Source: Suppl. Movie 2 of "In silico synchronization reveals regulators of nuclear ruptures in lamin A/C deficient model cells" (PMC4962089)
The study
The authors develop live imaging and automated image analysis to study how well the nuclear envelope keeps nuclear and cytoplasmic contents apart in cultured cells lacking A-type lamins, which are components of the nuclear lamina.

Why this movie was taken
It illustrates automated nuclear tracking on one marker. The cells are Lmna knockout mouse embryonic fibroblasts (MEF-LKO) expressing mCherry-NLS, a fluorescent protein with a nuclear localization signal, shown in grey; its brightness and location report where this protein is in the cell. Expression level differs between cells. Coloured dots and lines are software overlays, not fluorescence: each colour is one track, drawn progressively. The tracking algorithm allows temporal gaps. Single panel, single confocal sections on a spinning disk microscope with a 20x lens. The printed clock is in minutes, from 0' to 900' (15 h); 301 frames, so about 3 min apart. No scale bar.

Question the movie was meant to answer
How do the position, shape and mCherry-NLS signal of each nucleus behave over time, and how well do the tracks follow individual nuclei?

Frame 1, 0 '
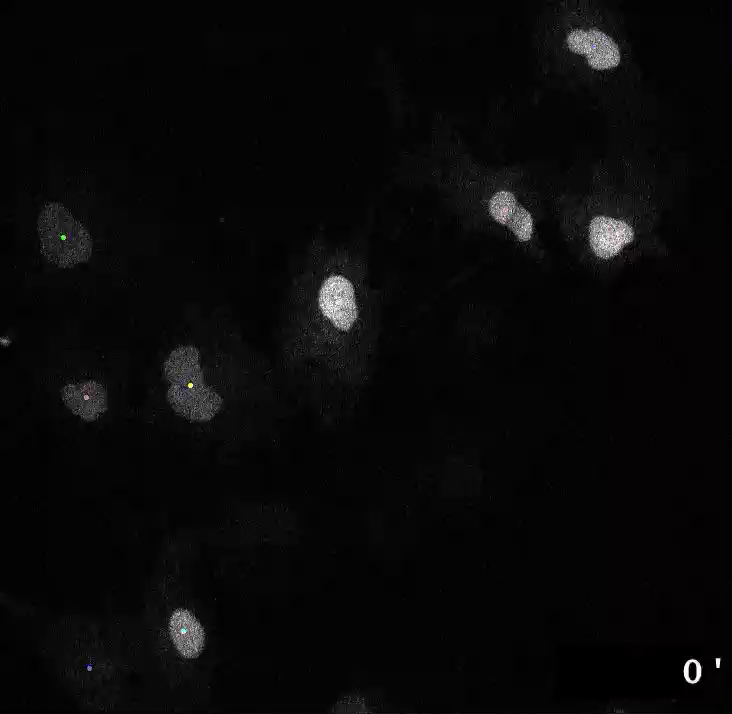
These are mouse fibroblasts without A-type lamins, so each nucleus relies on a lamina of B-type lamins alone, which in other work leaves it softer, easily deformed and prone to envelope rupture. Importins recognise the NLS and carry mCherry-NLS through the nuclear pores, and RanGTP releases it inside. Because the protein is small enough to leak back slowly, its nuclear level reflects ongoing import balanced against leakage. A tear would let it spill into the cytoplasm within minutes, and resealing would let import refill the nucleus. The movie can therefore probe both nuclear movement and compartment integrity over 15 h.

At the start, most nuclei hold their contents: mCherry-NLS fills them, with only a faint haze outlining some cell bodies, so import is outpacing leakage. Brightness differs severalfold between cells, most simply because of expression level. Several nuclei are misshapen. Two are pinched into two lobes, one in the cell to the upper right of the central one and one in a dimmer cell to the left, and others are notched, as expected of a weak lamina pulled on by the cytoskeleton, although overlapping lobes or nuclei could look similar in one section. One tracked cell near the lower left shows almost no nuclear contrast; it may express little, lie out of focus, or already be leaking, and only later frames can tell.

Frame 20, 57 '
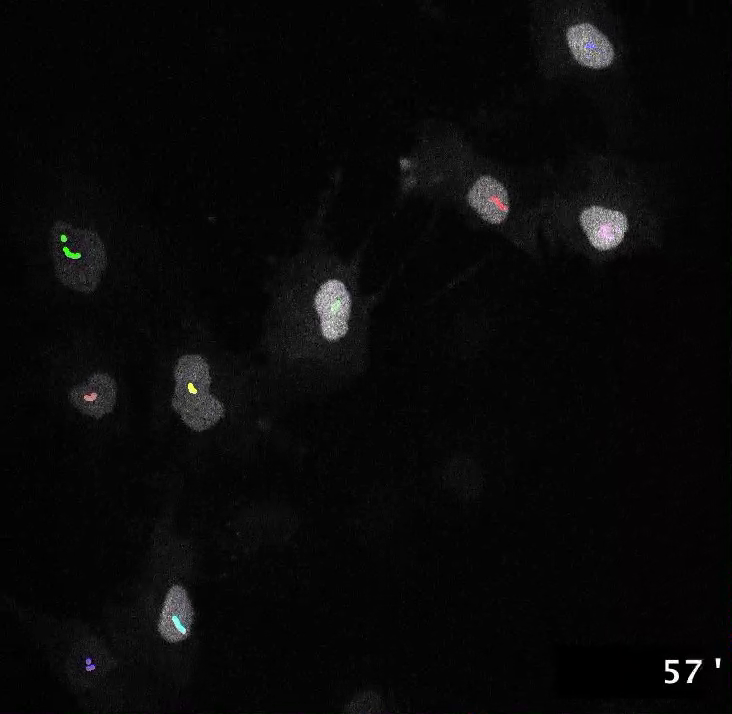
The nuclei are changing shape within minutes while still holding their contents, as expected of soft envelopes pushed and pulled by a moving cytoskeleton. In the cell to the central one's upper right, the smaller lobe shrinks by 9' and is gone by 15', leaving one rounded nucleus closer to the broad protrusion. The rounded nucleus covers about the same area as the two lobes together, which supports one continuous, constricted nucleus whose rear lobe was drawn through the waist rather than lost from the section, probably by actomyosin squeezing behind or pulling from ahead. This nucleus then dims slowly while the protrusion brightens, so a slight leak is possible, though spreading of the protrusion could contribute. Reshaping is reversible: the topmost nucleus loses its notch, whereas the central one gains a waist by 57'. The lowest bright nucleus advances along its cell's extension and tapers forward, suggesting traction at its front.

No nucleus empties abruptly, so these deformations did not cause a visible rupture. The faint lower-left cell begins with mCherry-NLS spread through a broad, pointed cell body and no clear nucleus; one round nucleus then gains an outline, slightly above its cytoplasm by 57'. That fits slow import refilling a nucleus that lost its contents before the movie began, in a weakly expressing cell. Its track has few points, but the brighter nuclei are followed well.

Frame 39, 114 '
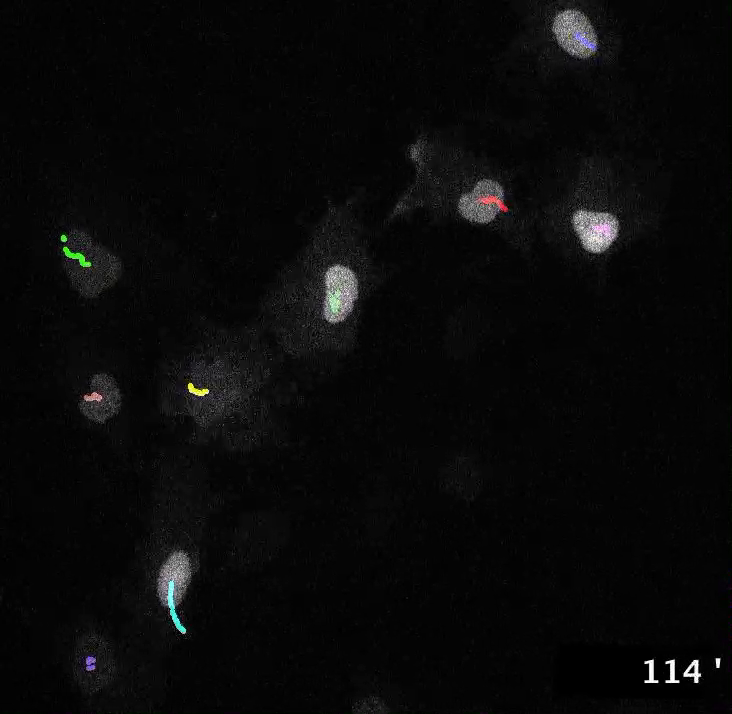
The dimmer two-lobed nucleus has lost its compartment barrier. It keeps its mCherry-NLS through 111' while its waist fills out, but by 114' the protein has spread through the cell body with little nuclear contrast left. Loss within a single 3-minute interval is too fast for failing import alone, so a large envelope rupture is likely. The cell still looks spread rather than rounded, which argues against mitotic envelope breakdown without excluding it: one nucleus refilling would support rupture, two daughters mitosis.

The central cell leaks twice, less completely. After its waist appeared at 57', its nucleus loses about a third of its brightness at 66', partly refills, pushes out a small pointed bulge by 78', and drops again by about two fifths at 81', each time as the cytoplasm brightens. Import restores most of the nuclear signal by 114'. These opposite, stepwise changes are hard to explain by focus and suggest two small tears, each soon resealed.

The nucleus to its upper right becomes cleft yet stays largely filled, so deformation need not empty a nucleus. The lowest bright nucleus keeps advancing. The emptied nucleus now offers its track little contrast, making it a test of gap bridging.

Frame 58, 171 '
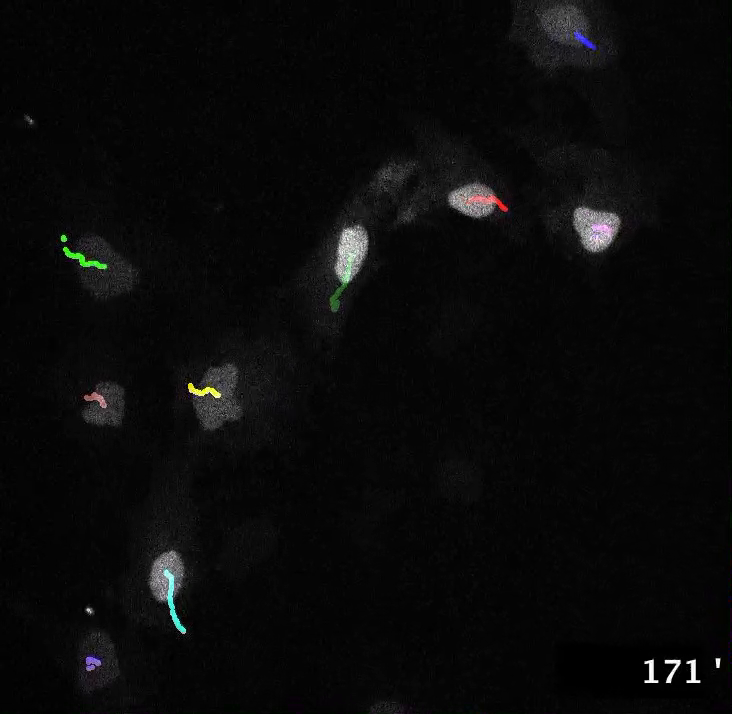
The dimmer ruptured cell has repaired its envelope. mCherry-NLS stays spread through its cytoplasm until about 132', then one lobed nucleus regains contrast by 144' and fills further by 171' as the cytoplasm dims. A single refilled nucleus in a spread cell favours rupture over mitosis. Loss took minutes but recovery takes tens of minutes, because import must pump the protein back pore by pore once the hole is sealed, probably by ESCRT-III, as in other ruptured cells (PMC8657813).

The topmost nucleus ruptures next: filled at 135', it has lost most of its signal to the cytoplasm by 138', and at 171' is back to only a little over half its earlier brightness. It was fairly smooth beforehand, so visible lobing is not required. Its track gains no points after the leak, whereas the first ruptured cell's track continues.

The cleft nucleus smooths and brightens by about a third as its area in the section shrinks by nearly a fifth, while its cytoplasm fades little. Compaction, or a turn relative to the section, therefore explains most of the brightening, with at most a small recovery from leakage. The central nucleus moves forward with its narrowing cell and continues to refill after its leaks, so its repaired barrier has withstood this movement so far.

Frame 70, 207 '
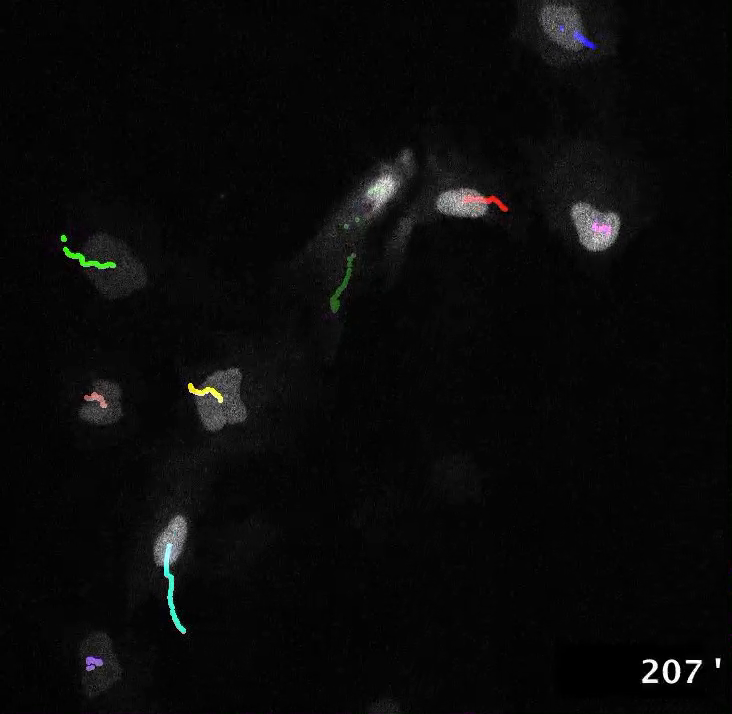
The central nucleus ruptures as it is drawn forward into its cell's narrow extension. From 174' it pushes a thin protrusion from its leading end, and it stays filled through 180'; by 183' mCherry-NLS has spread along the cell and the nuclear outline is almost lost. The protrusion is probably a herniation where the weak lamina gave way under pressure, although this single section does not show the hole itself. This is the nucleus that leaked twice before 90', and the loss comes when it is about as elongated as at any earlier time, so a weak site reloaded by the narrow path is plausible.

Contrast returns further forward by 189', and a compact, bright nucleus is evident by 207' with cytoplasmic signal remaining. Its area in the section falls by about half over this time while the total signal inside it hardly rises, so much of the early brightening is contents concentrated in a smaller profile rather than net import. A sharp boundary nevertheless suggests that resealing has begun. The topmost nucleus meanwhile keeps refilling.

Both tracks resume after gaps with separated points, so identity survives lost contrast. The lowest bright nucleus elongates and advances without emptying, showing that strain alone need not breach the envelope.

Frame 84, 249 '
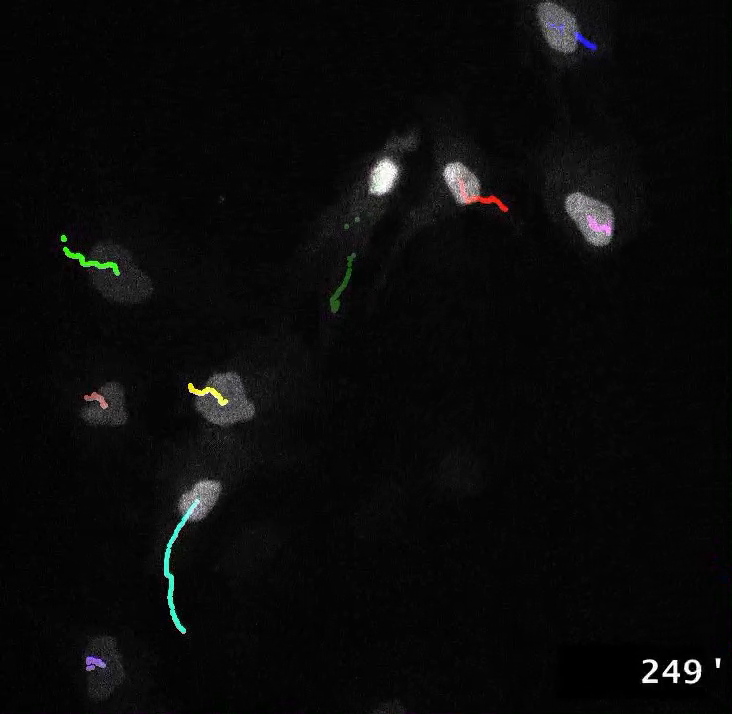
Repair now dominates, with no nucleus visibly emptying over these 42 minutes. The central nucleus keeps recovering mCherry-NLS. It forms a sharply bounded, bright oval by about 228', and the signal along its cell has faded markedly by 249'. Its nuclear signal rises by about a third while its area stays roughly constant, so compaction no longer explains the gain: these opposite changes support a resealed envelope with import outpacing leakage. The topmost nucleus likewise clears its cytoplasm, more than 100 minutes after its leak.

The nucleus to the central one's upper right rounds by 222' and then lengthens along a new axis, roughly across its old one, as its cell's rear process thins. Tension has probably shifted as the cell changes direction, turning or remoulding the soft nucleus without breaching it. The right-of-centre nucleus, the rightmost one tracked, loses its notch, again showing that lobing is reversible. The lowest bright nucleus advances, veers and shortens while staying filled, suggesting that its stretch was elastic, and its track follows continuously.

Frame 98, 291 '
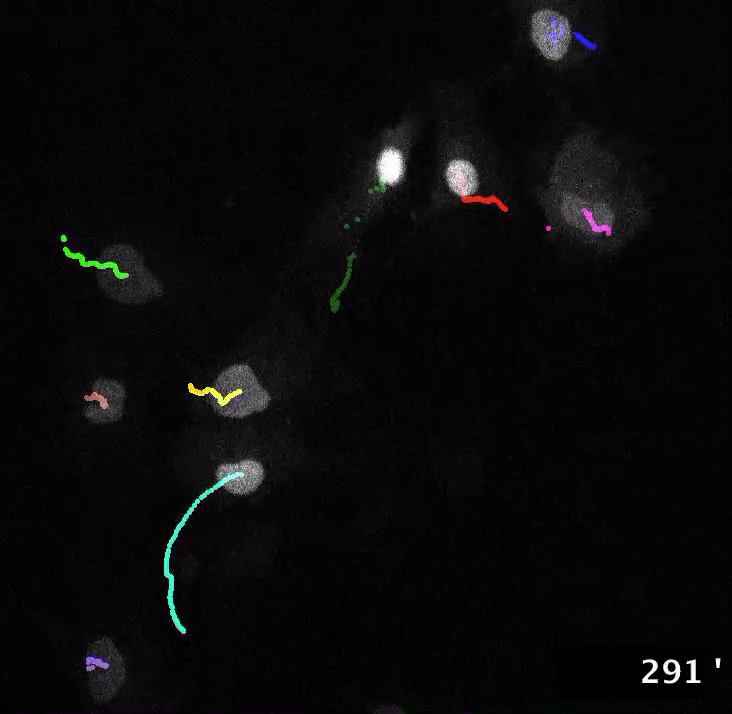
The right-of-centre nucleus is the next to rupture. It is still filled at 255', but by 258' it has lost more than half its brightness and mCherry-NLS is flooding a broad, flat cell body, leaving little nuclear contrast by 264'. The cell remains spread with ruffled edges, and one nucleus reappears in place from about 270', which again favours a tear over mitosis. Recent loss of its notch gave no protection. Its return so soon after the leak suggests quick resealing, but at 291' much protein remains outside, so import has far to go.

The central nucleus stays bright and compact, so its repair has held for over an hour, and the topmost nucleus, now rounder, also keeps its contents. Both tracks gain points again once contrast returns, whereas an isolated point near the left edge of the newly ruptured cell is probably a segmentation error. The lowest bright nucleus keeps turning along a curved path and acquires a notch by 291' without leaking.

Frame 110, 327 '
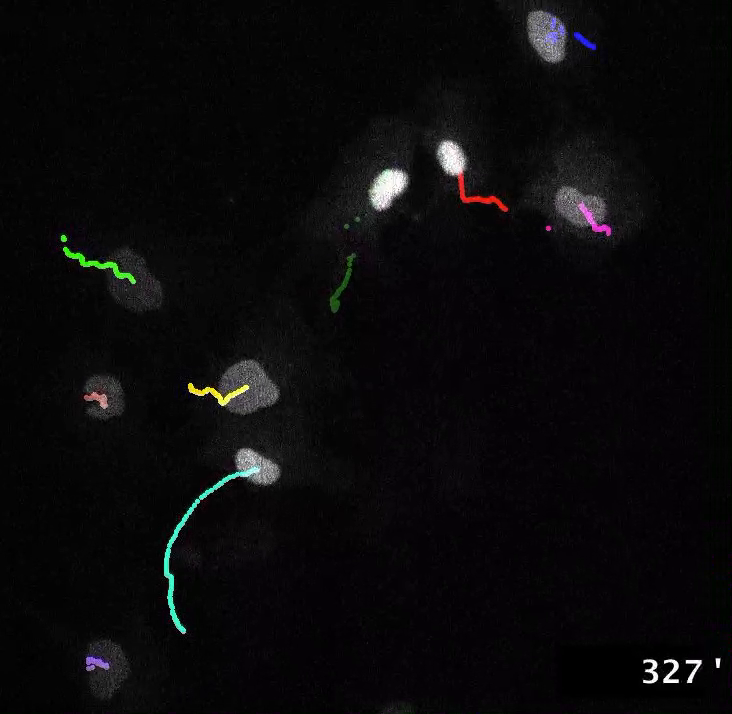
The right-of-centre nucleus is refilling, which supports a resealed envelope. Its mCherry-NLS contrast rises steadily from 297' while the broad cell body dims, yet haze remains at 327', over an hour after the leak. Recovery here is therefore slow, probably because import must clear a large cytoplasmic volume. The nucleus is cleft into two lobes again while it fills, so reshaping does not prevent recovery.

The central nucleus reverses direction, moving back toward the rear and tilting as its cell body broadens, and it is notched by 327'. It looks broader and less intensely bright than at 291', consistent with relaxing from compaction; a slight leak is possible, but it stays sharply bounded. Its neighbour to the right instead narrows, brightens and moves up, probably concentrating its protein by compaction or by turning relative to the section.

The lowest bright nucleus deepens its notch into a waist as it advances. The nucleus just above it pushes out a small bulge near 315' that broadens again by 321'. Neither empties, so such deformations remain survivable.

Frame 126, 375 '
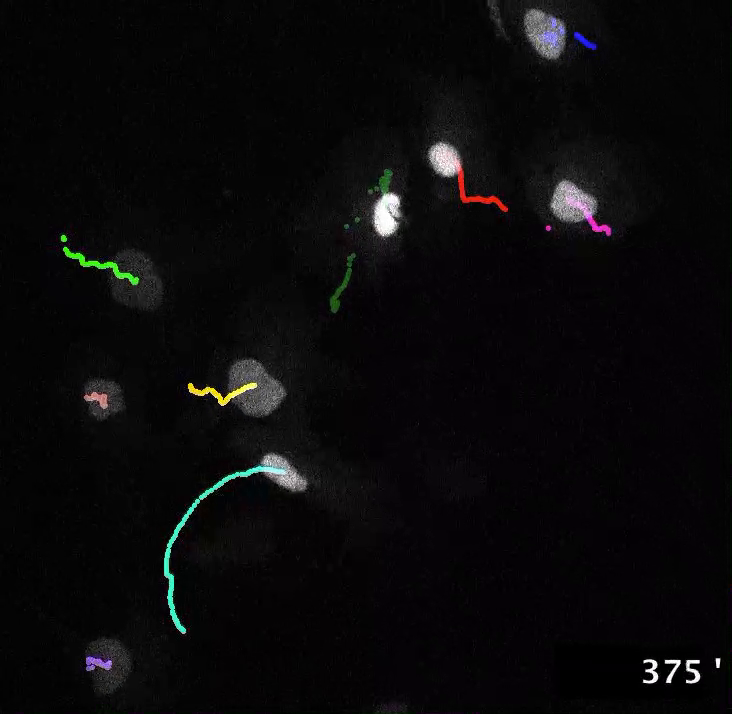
The central nucleus is folding rather than rupturing. Its shallow notch deepens into a kidney shape by 351' and a tight hook by 375', as the nucleus moves back toward its cell's rear. mCherry-NLS stays concentrated inside with no cytoplasmic flood, so the repaired envelope tolerates severe bending. A local cytoskeletal load, perhaps around the centrosome or from actomyosin, probably indents one side. Its track resumes and follows the reversal.

The right-of-centre nucleus continues to refill while its broad cytoplasm dims, and loses its cleft, so import still outpaces leakage nearly two hours after rupture. The central nucleus's right-hand neighbour rounds and dims slightly, consistent with relaxing from its earlier compact state or turning relative to the section. The lowest bright nucleus loses its waist and stretches into a narrow oval as it advances, still filled.

A thin process bearing mCherry-NLS appears beside the topmost nucleus. It probably belongs to another cell whose nucleus is out of view, so its barrier cannot be judged.

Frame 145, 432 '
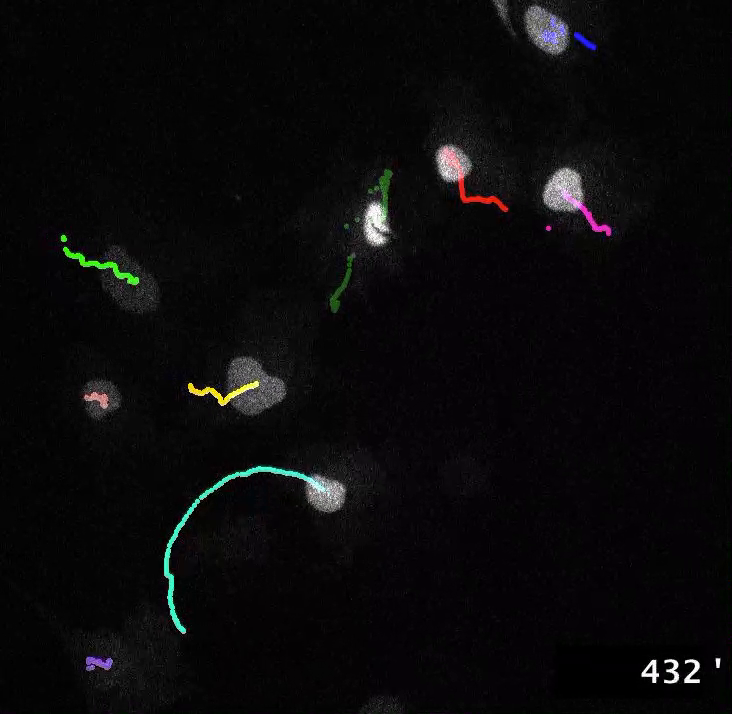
The faint lower-left cell loses its nuclear compartment. Its nucleus still holds mCherry-NLS at 390', fades into rising cytoplasmic haze at 393', and by 396' the protein has spread through a wide cell body. A large rupture is likely, because import failure alone should act more slowly, and the cell stays spread with pointed extensions rather than rounding for mitosis. No nucleus has clearly reappeared by 432', so resealing or refilling is slower than in the right-of-centre cell. Its nuclear signal had climbed steadily to more than twice its starting level since 0', and the cell now looks much as it did in the first frames, which strengthens the view that it began the movie recovering from an earlier leak. Its track gains no points while contrast is missing.

The brightest, central nucleus stays filled although its hook becomes a narrow crease, so the fold persists without a breach. The nucleus just above the lowest bright one deepens its notch into two lobes, also without emptying. The lowest bright nucleus advances and rounds up, and the right-of-centre nucleus keeps clearing its cytoplasm.

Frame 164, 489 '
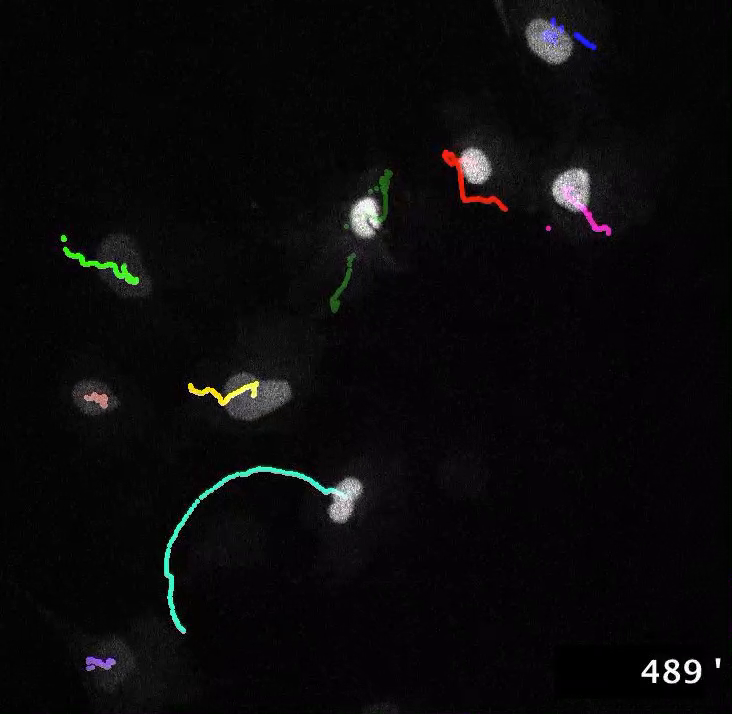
The lower-left cell is rebuilding its nuclear compartment. Its nucleus is barely distinguishable until about 441', then a faint round outline returns from about 450' and is clearer by 489', although mCherry-NLS still fills much of the spread cytoplasm. One nucleus returning in place supports rupture followed by resealing rather than division. Contrast is first regained roughly 50 minutes after the loss, and refilling is still incomplete, consistent with slow import into a weakly expressing cell. Its track gains a few points again as contrast returns.

The lowest bright nucleus now advances more slowly and remodels instead. It grows a second lobe by about 450', becomes dumbbell-shaped by 471', partly loses its waist at 480' and is pinched again at 489', all without emptying. Such rapid changes suggest fluctuating cytoskeletal squeezing, perhaps as the cell reorients.

The central nucleus broadens and its crease reopens into a curved cleft, still filled. Its right-hand neighbour reverses direction, is briefly waisted and rounds again, while the two-lobed nucleus above the lowest one lengthens as its notch becomes shallower. No new rupture is visible.

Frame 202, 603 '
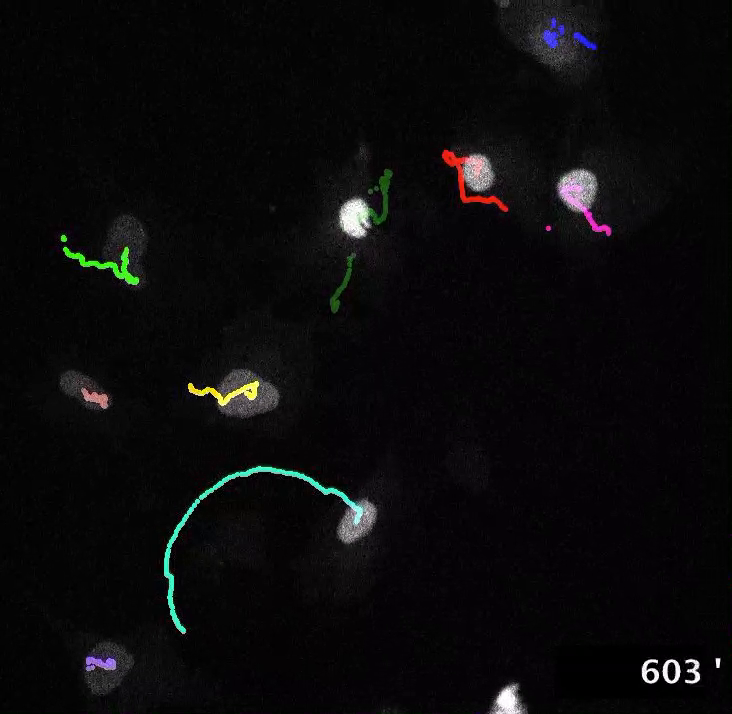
The topmost nucleus ruptures a second time. It keeps mCherry-NLS sharply confined through 597', but by 600' it has lost over half its brightness and the protein fills a broad cell body, leaving only weak contrast around the nucleus. The cell is still spread, so a tear is more likely than mitotic breakdown, though refilling has yet to be seen. Its first repair held for more than seven hours, so resealing restores the barrier without curing the underlying weakness, probably because the lamina still lacks A-type lamins. The smooth oval outline beforehand again gave no warning.

The lower-left nucleus meanwhile sharpens as its cytoplasm fades, so import continues to refill it, more than three hours after its leak. The lowest bright nucleus loses its waist by about 546' and becomes a smooth, slowly moving oval, suggesting that the squeezing force has relaxed.

The dim nucleus nearest the left edge elongates and shifts outward late in the interval while its track lags behind, probably because contrast is weak. A very bright, untracked cell also enters at the lower edge; its nuclear boundary cannot yet be judged.

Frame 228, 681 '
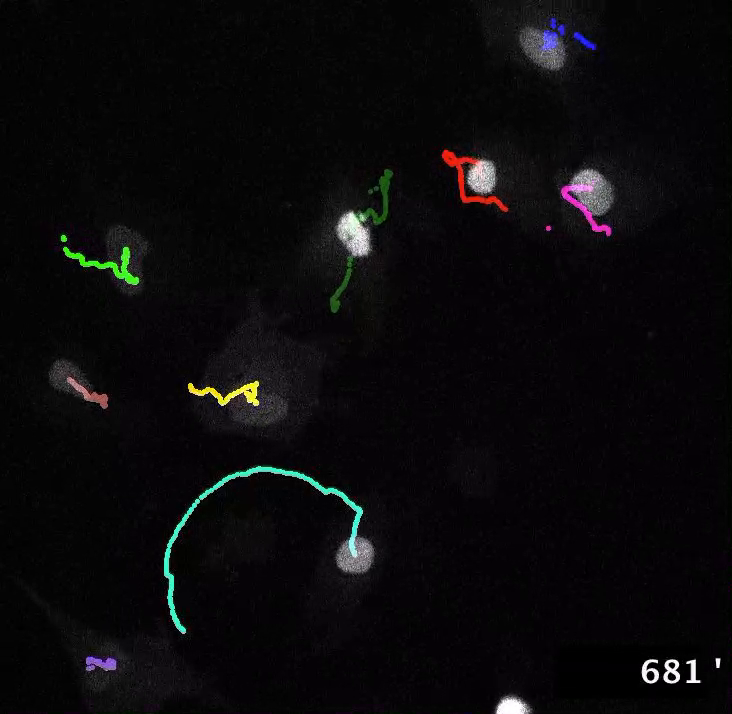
Two cells lose their nuclear barriers within minutes of each other, and both are repeat ruptures. The broad nucleus just above the lowest bright one is filled at 642' and floods its cytoplasm by 645'. It is the dimmer two-lobed nucleus that emptied by 114', so its first repair held for almost nine hours; it tolerated repeated lobing in between, and surviving one deformation does not guarantee the next. One faint nucleus already reappears there by 681', favouring resealing over division. The lower-left nucleus is filled at 648' and has emptied into a spread, pointed cell body by 651', just over four hours after its previous loss; it barely stands out at 681'. The near-coincidence in these well-separated cells is probably chance.

The topmost nucleus answers the open question from 603': a single nucleus regains contrast by about 610' and is a clear oval by 681', supporting rupture and repair rather than mitosis. Haze persists, so import is still catching up.

The central nucleus elongates and becomes clefted while moving rearward, and the lowest bright nucleus rounds up as it turns back; both stay filled. The track of the dim nucleus nearest the left edge has now largely caught up.

